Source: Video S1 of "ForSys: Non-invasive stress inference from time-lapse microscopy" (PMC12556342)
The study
The authors present ForSys, software that estimates stress at cell-cell borders and pressure inside cells from the geometry and motion of cell junctions in segmented microscopy images. They test it on simulated tissues, Xenopus epithelium and the zebrafish lateral line.

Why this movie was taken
It applies the dynamic mode of ForSys to a moving tissue, the lateral-line primordium, a group of just over 100 cells that migrates along the living, anaesthetised zebrafish larva (40-48 h post-fertilization). Top panel: cell membranes labelled green by Tg[-8.0cldnb:Lyn-EGFP], spinning-disk confocal, 63x objective, a single basal z-slice chosen per time point. Anterior is left, posterior right; migration is toward the right. Bottom panel: computed map of the same frame, not fluorescence. Border colour is inferred stress (black/purple low, orange to pale yellow high); cell fill is inferred pressure (blue low, grey middle, yellow high), both in arbitrary units. One frame every 2 min, 0 to 30 min on the printed clock. Scale bar 10 µm.

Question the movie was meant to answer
How are inferred border stresses and cell pressures distributed across the migrating primordium, and how do they relate to cell shape and behaviour over time?

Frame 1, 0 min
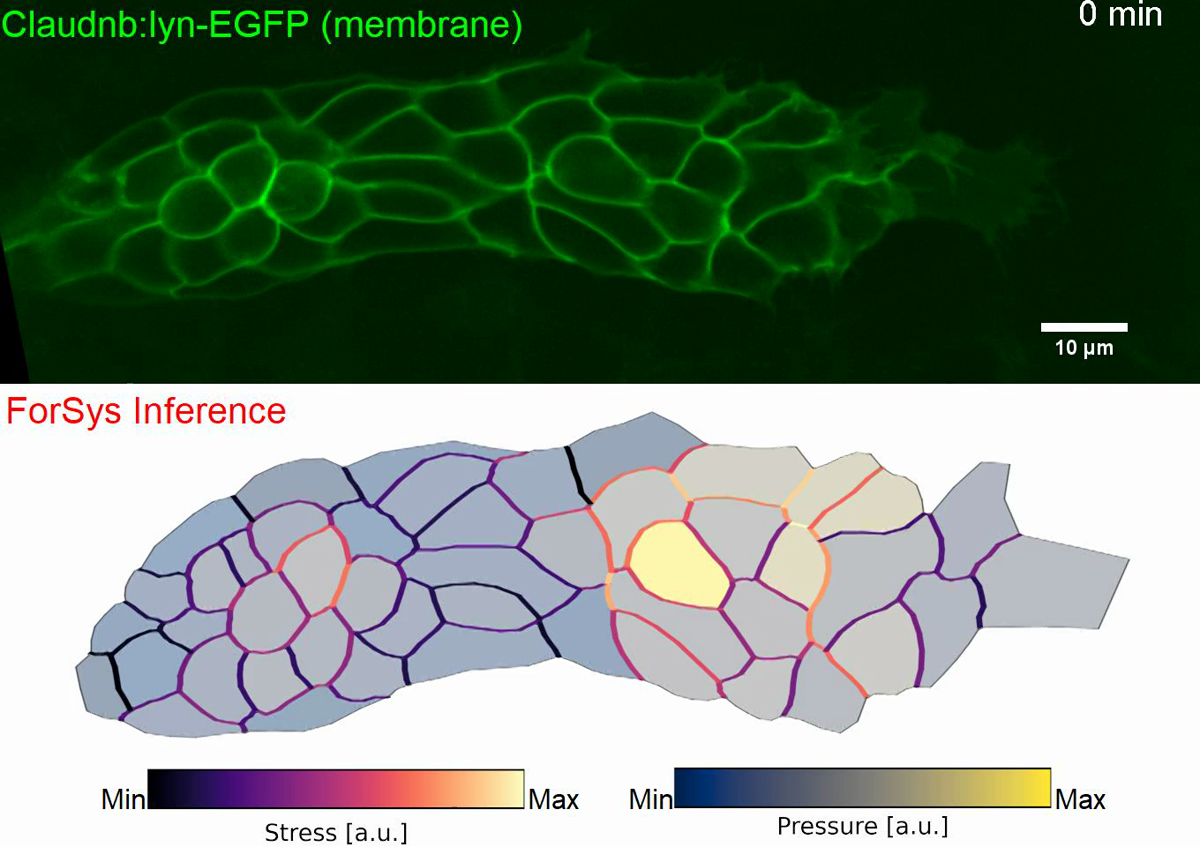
The lateral-line primordium is an epithelial cohort that crawls beneath the larval skin and deposits the clusters that become sensory neuromasts. From other work, its cells follow Cxcl12a using Cxcr4b, while trailing cells clear the chemokine through Ackr3b and so sustain the gradient (PMC7688310). Wnt signalling keeps leaders mesenchyme-like, and FGF organises followers into apically constricted rosettes. Lyn-EGFP outlines the membranes in one basal slice, so those constrictions, and most of the cells' depth, lie outside this view. ForSys asks how tension at junctions and pressure within cells balance as the group moves; its values are relative inferences, not measurements.

The primordium is already polarised for migration: leaders extend thin, ragged protrusions ahead, while followers stay tightly joined. Rounded cells cluster in the trailing part, four of them meeting around a short central contact, probably a forming proneuromast, and elongated cells link it to the leading half. Inferred stress and pressure are mostly higher in that leading half, yet the foremost cells have low-stress borders and only intermediate pressure. Among the followers, low stress gives way to a local rise around one cell of the rounded cluster. The highest pressure belongs to a large, smoothly outlined cell behind the leaders. Pressure would fit preparation for division, since mitotic cells round up, but its basal outline is an oval about 1.7 times longer than wide, so packing or its basal cross-section could equally explain it.

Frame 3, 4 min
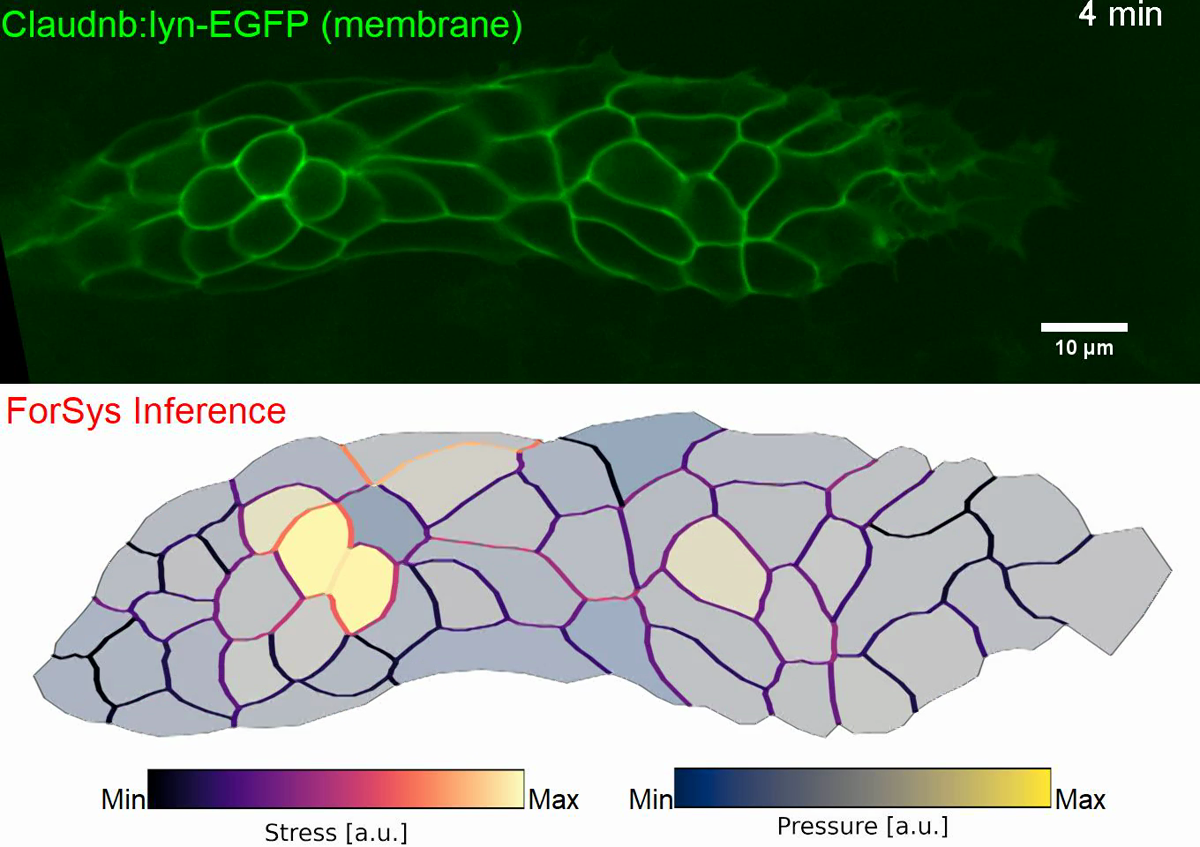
The primordium keeps crawling, but its two halves advance unevenly. The large cell behind the leaders moves roughly 4-5 µm, the rounded trailing cells only about 2-3 µm, so the elongated cells between them span a longer gap. This probably reflects weaker traction in a proneuromast nearing deposition, though no separation is visible. The leaders continue remodelling their protrusions.

The inferred pressure peak has moved from that large cell to two adjoining rounded cells in the trailing cluster, whose shared border now carries the highest stress; one of the pair, already bordered by raised stress at 0 min, becomes rounder. Local crowding or cortical contraction could explain this, but so could cells shifting through the basal slice. Stress has dropped across much of the leading half. The large cell remains undivided and looks more angular at lower pressure, weakening the mitotic-rounding idea. Because values are relative, its drop need not mean an absolute loss of pressure.

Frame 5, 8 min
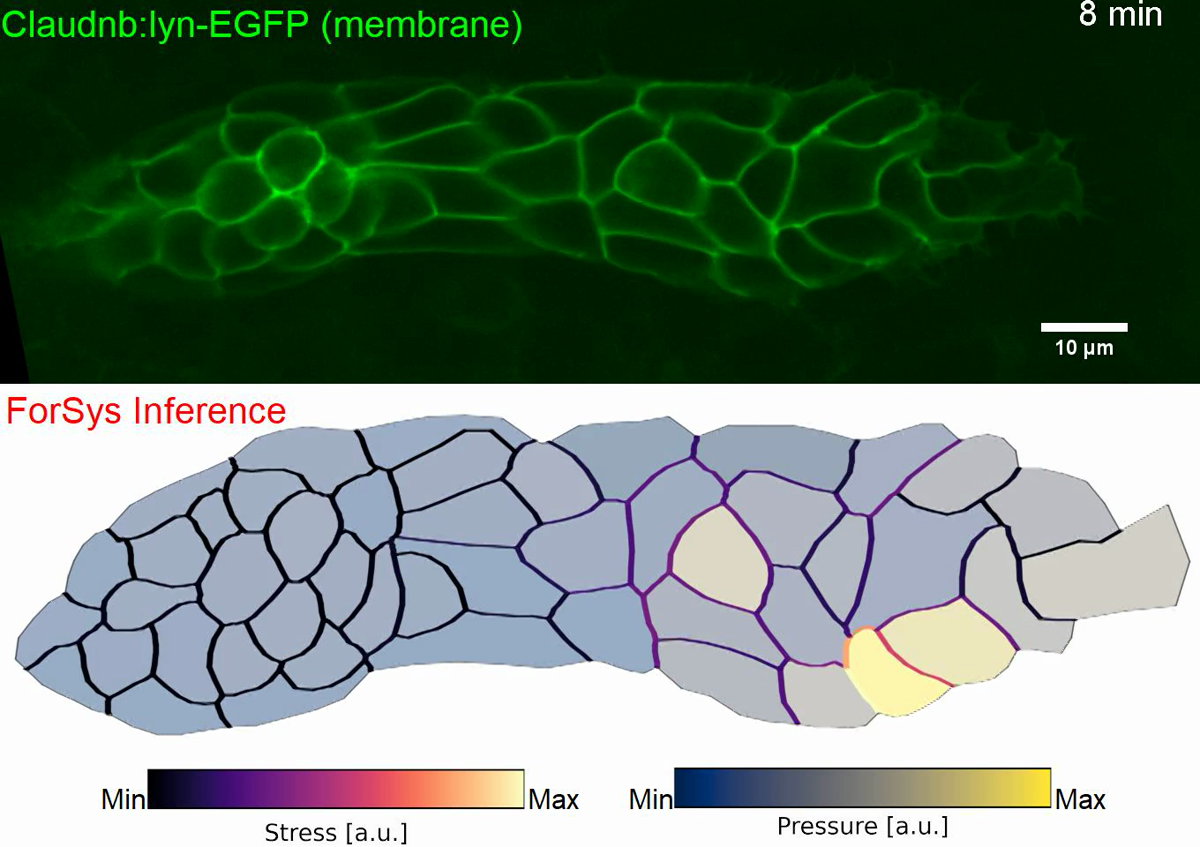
The primordium continues forward as a joined cohort. The large cell behind the leaders advances about 2.7 µm and the rounded trailing cells nearer 2 µm, so the trailing cluster still lags, though by less than before, and the elongated cells between them span a slightly longer gap. Weaker traction in the trailing cluster remains possible.

Inferred stress collapses across that cluster, mostly after 6 min, and the pressure peak moves to two adjoining cells on one flank just behind the leaders. Yet one of the former peak cells remains round and bright-edged, while its partner narrows to a crescent. Real relaxation would probably alter more than one cell, so part of the collapse may reflect rescaling to the new maximum or sensitivity of the inference. The outer flank cell has a faint border and few junctions, leaving its pressure poorly constrained. The large cell stays moderately pressurised and undivided. Leaders show fewer ragged protrusions and clearer cell outlines, which could mean protrusion retraction or a slightly higher slice.

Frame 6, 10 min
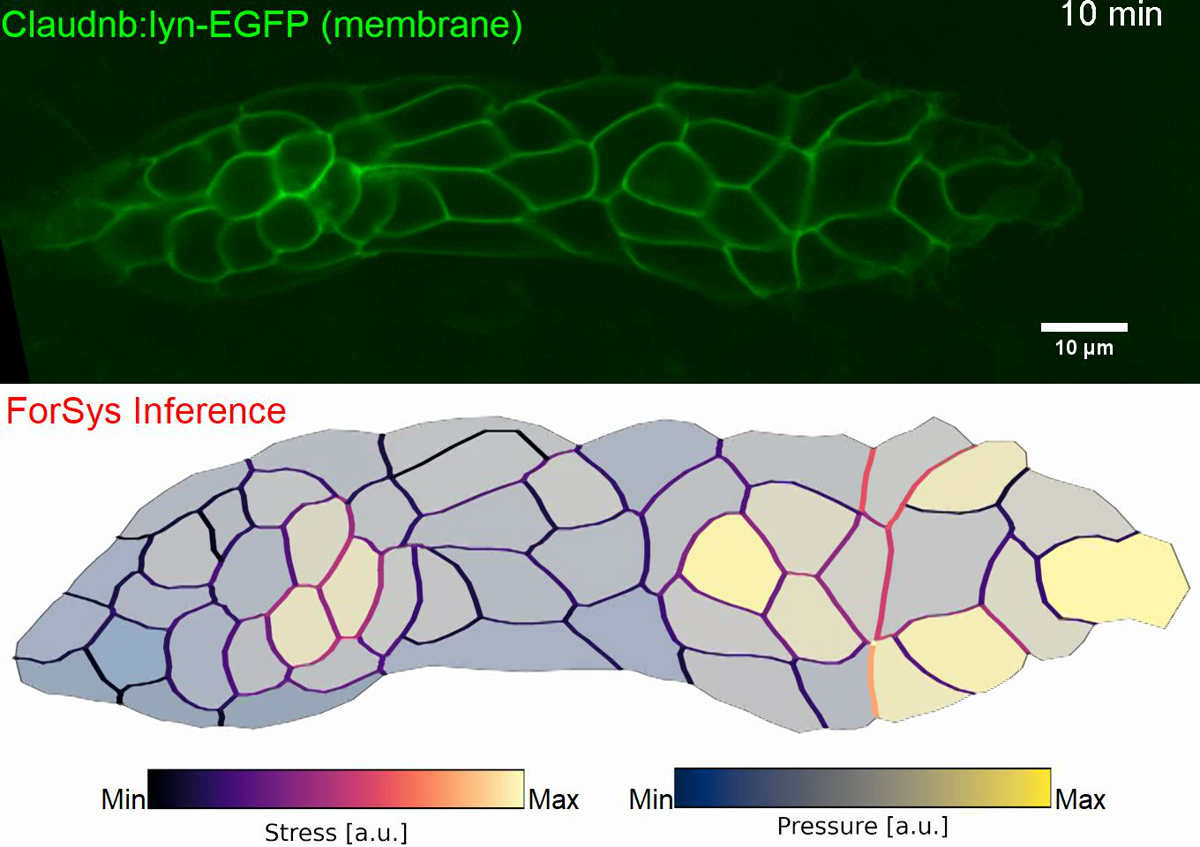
The primordium's front half is shortening as followers move up behind the leaders. Junctions just behind the leaders advance about 2-3 µm, against 1-1.5 µm for the large cell and the rounded trailing cells, while the foremost tip hardly moves. This could be cell bodies catching up with earlier protrusions, although a thin leading edge may lie outside the slice.

Where the followers moved fastest, raised inferred stress now crosses the primordium from flank to flank, peaking beside the pressurised flank pair. This may be transverse tension, or the dynamic inference responding to junction speed. Pressure also rises in the large cell, still undivided, and in the foremost leader, whose open edge constrains it poorly.

Stress partly returns to the trailing cluster, with pressure raised in three touching cells whose outlines barely change. That favours inference sensitivity over true relaxation at 8 min. Rescaling could add to the swing: each map so far spans the full colour range, so every value is relative to its own frame and a strong border elsewhere can make the cluster look slack.

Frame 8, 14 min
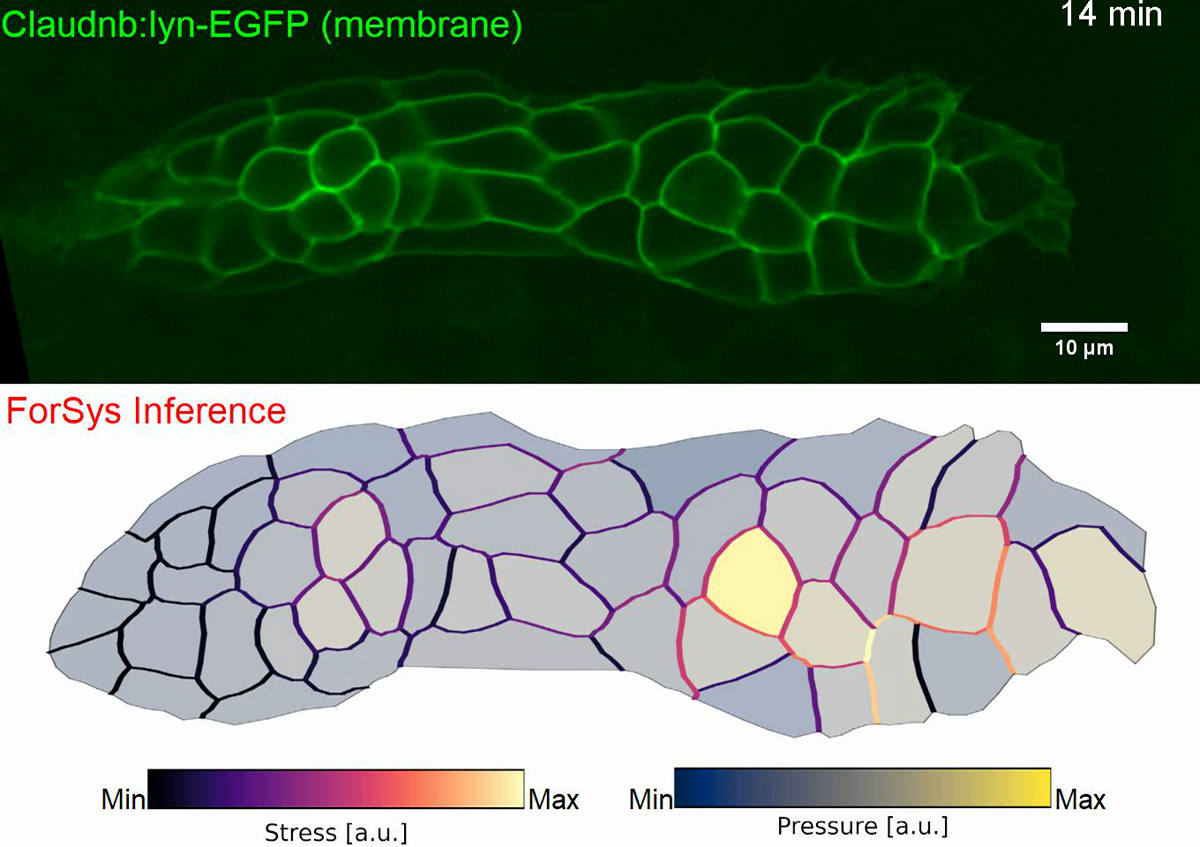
The primordium's front keeps compacting, but the body behind it now closes the distance. Rounded trailing cells and the large cell each advance about 4 µm, cells just behind the leaders nearer 3-3.5 µm, while the tip stalls or draws back slightly as its smooth lobe gives way to short spikes. Leaders may be changing protrusions while followers push up behind, though a shift in slice could hide a thin leading edge. Slanted, narrowing cells on one flank fit crowding.

Near the opposite flank, a crowded meeting point opens into a short, bright junction of about 2 µm at the end of a slender flank cell, probably a neighbour rearrangement. Inferred stress peaks on the short border beside it, between the slender cell and the cell ahead of the large cell; a shrinking junction could be tense, but in general short borders are where this inference is least reliable (PMC13226890).

The large cell becomes rounder, stays undivided and is clearly most pressurised, with stressed borders, consistent with compression against the stalled front. Pressure in the flank pair has fallen, so that peak was transient. Stress in the trailing cluster surges around 12 min and falls again with little shape change, reinforcing inference sensitivity. Elsewhere, stress persists around the broad cell behind the leaders.

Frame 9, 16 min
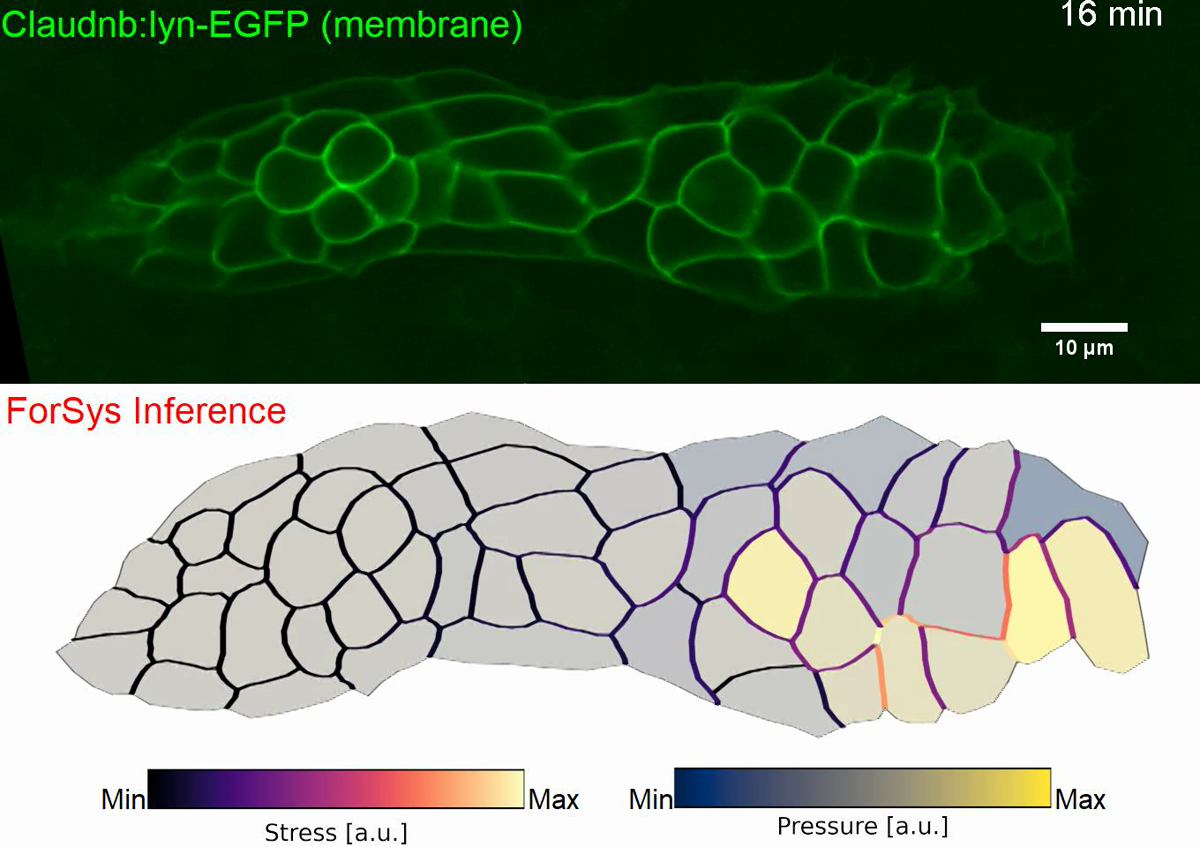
The primordium keeps compacting against a stalled front: the large cell and rounded trailing cells each advance about 2 µm, the broad cell behind the leaders about 1-1.5 µm, and the tip barely moves. The border in front of the cell just behind the tip shifts forward, shortening the foremost cell, and inferred pressure climbs sharply in both. Followers pushing on leaders would explain this, although their open edges constrain pressure poorly. The large cell stays highly pressurised and undivided.

Stress is now concentrated near the front, around the broad cell and at the short junction. That junction has not lengthened, so a completed neighbour exchange is not supported.

In the trailing cluster, stress falls to near minimum and pressure evens out, yet its cells stay just as rounded and sharply outlined. Pressure differences across a curved border scale with its tension, so a low-tension solution also erases them. This looks like another swing of the inference rather than simultaneous relaxation.

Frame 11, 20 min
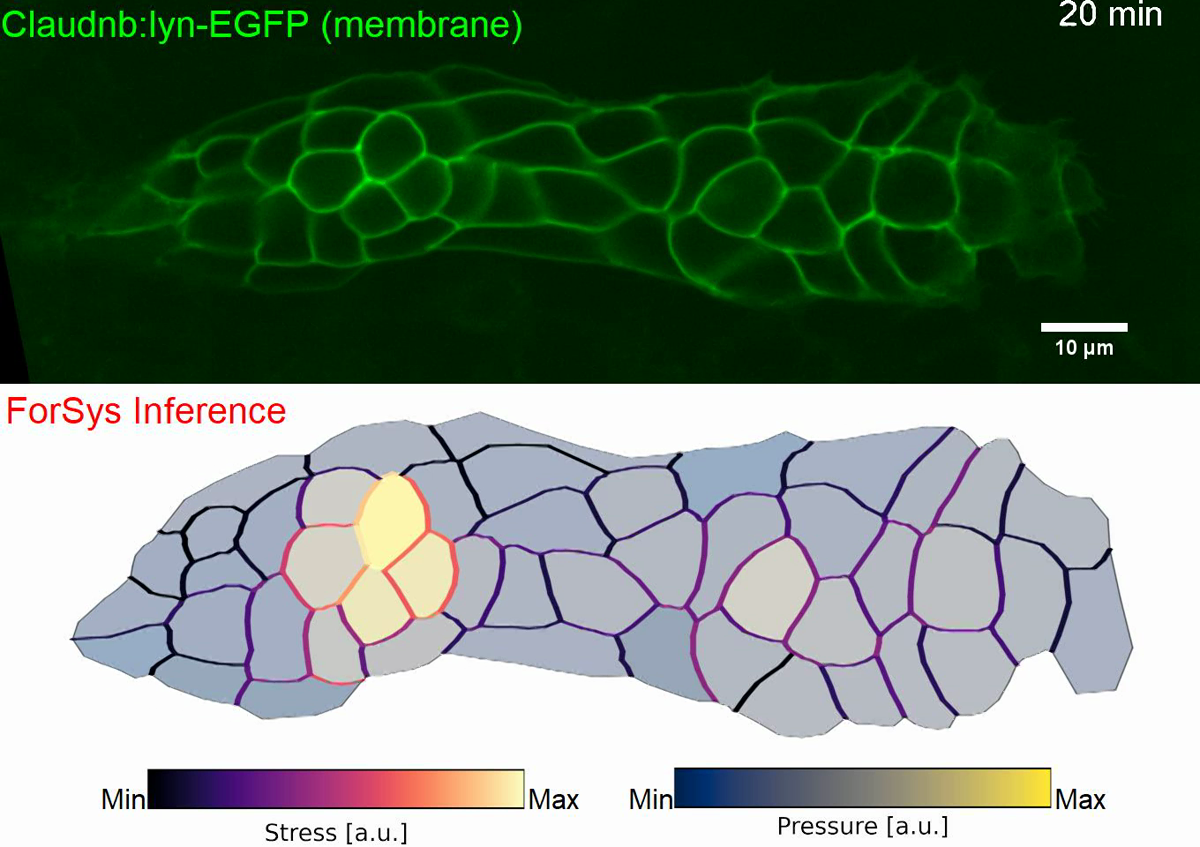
The primordium's compaction now spreads to its middle. The rounded trailing cells advance about 3.7 µm against 2.4 µm for the large cell behind the leaders, so the elongated cells between them span a shorter gap. The tip regains roughly 2-3 µm, so its stall was temporary, and the leaders' membranes become faint lobes, either thinly spread or leaving the slice. Pressure in the leaders drops by 18 min, consistent with released compression, but their outlines were also redrawn.

The broad cell behind the leaders becomes compact and nearly round, its basal outline shrinking from about 87 to 75 µm². Crowding could do this, and so could early mitotic rounding. Beside it, the slender flank cell's bright junction lengthens from about 2 to 4 µm after 18 min, so a neighbour rearrangement is progressing.

At 18 min, pressure peaks in the large and broad cells; by 20 min it, and stress, have jumped to the trailing cluster. The former crescent there is now slightly rounder and among the three most pressurised cells, but its area hardly changes. The cluster moves only marginally faster after 18 min while the large cell slows, so neither shape nor speed accounts well for so abrupt a jump. The large cell remains undivided.

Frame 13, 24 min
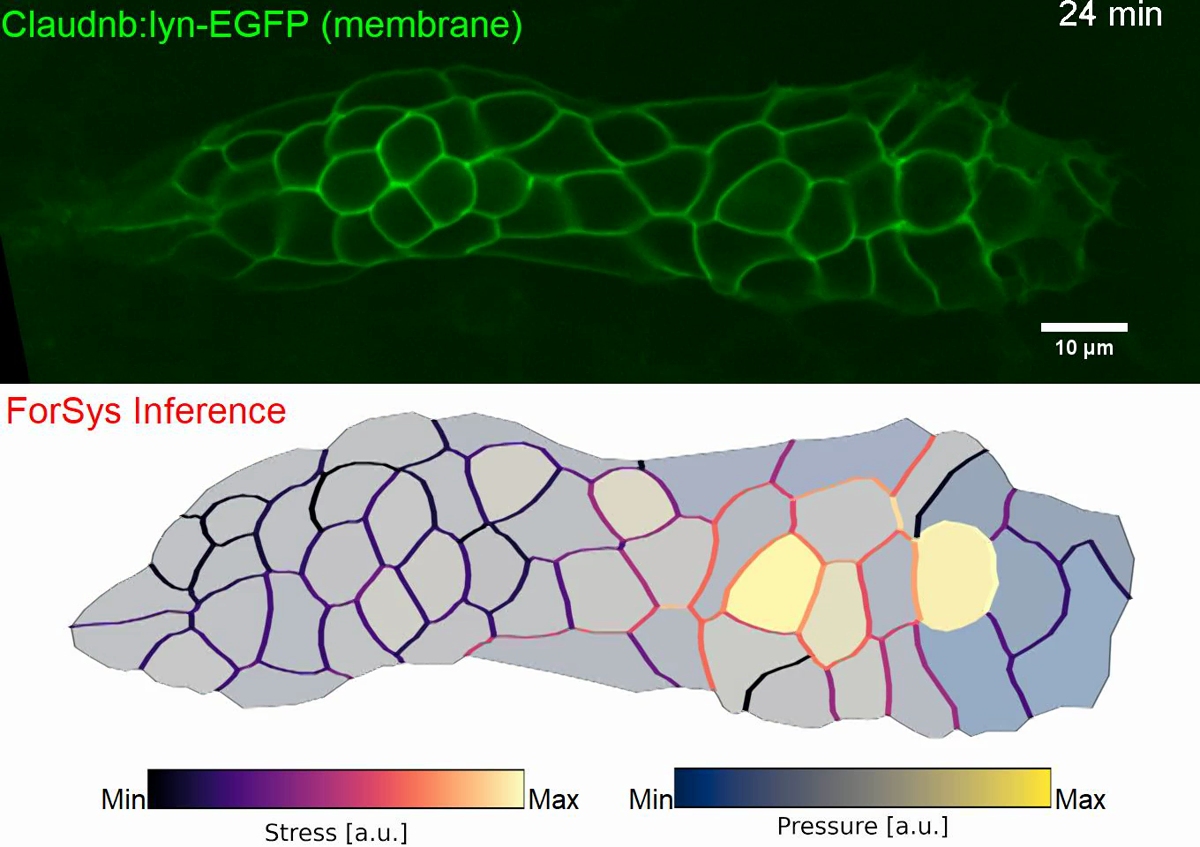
The primordium's trailing cluster keeps its core as it moves: the same four rounded cells seen at 0 min still meet around a short central contact. The roundest of them flattens against its neighbours, the former crescent fills out to a similar size, and compact profiles replace elongated ones just ahead. Proneuromast cells may be packing around this core, but a slice shift could also sharpen these outlines.

Near the front, the flank rearrangement goes through. By 22 min the slender cell has lost its contact with the cell ahead of the large cell, and the two cells that this border had kept apart now share a new contact of about 1 µm, still present at 24 min. The lost border is the one that carried peak inferred stress at 12-18 min, as expected if tension shrinks junctions, although its shortness makes that value uncertain.

Inferred pressure shifts abruptly after 22 min from the trailing cluster to the large and broad cells, with peak stress on the broad cell's front border and low pressure in the leaders. The broad cell is now almost circular and its basal outline smaller still, about 67 µm², so rising cortical tension, as in mitotic rounding, could contribute; newly outlined leader junctions also change the calculation. Both halves and the tip advance about 2-3 µm, weakening speed alone as the explanation. The large cell, equally pressurised, stays oval and undivided.

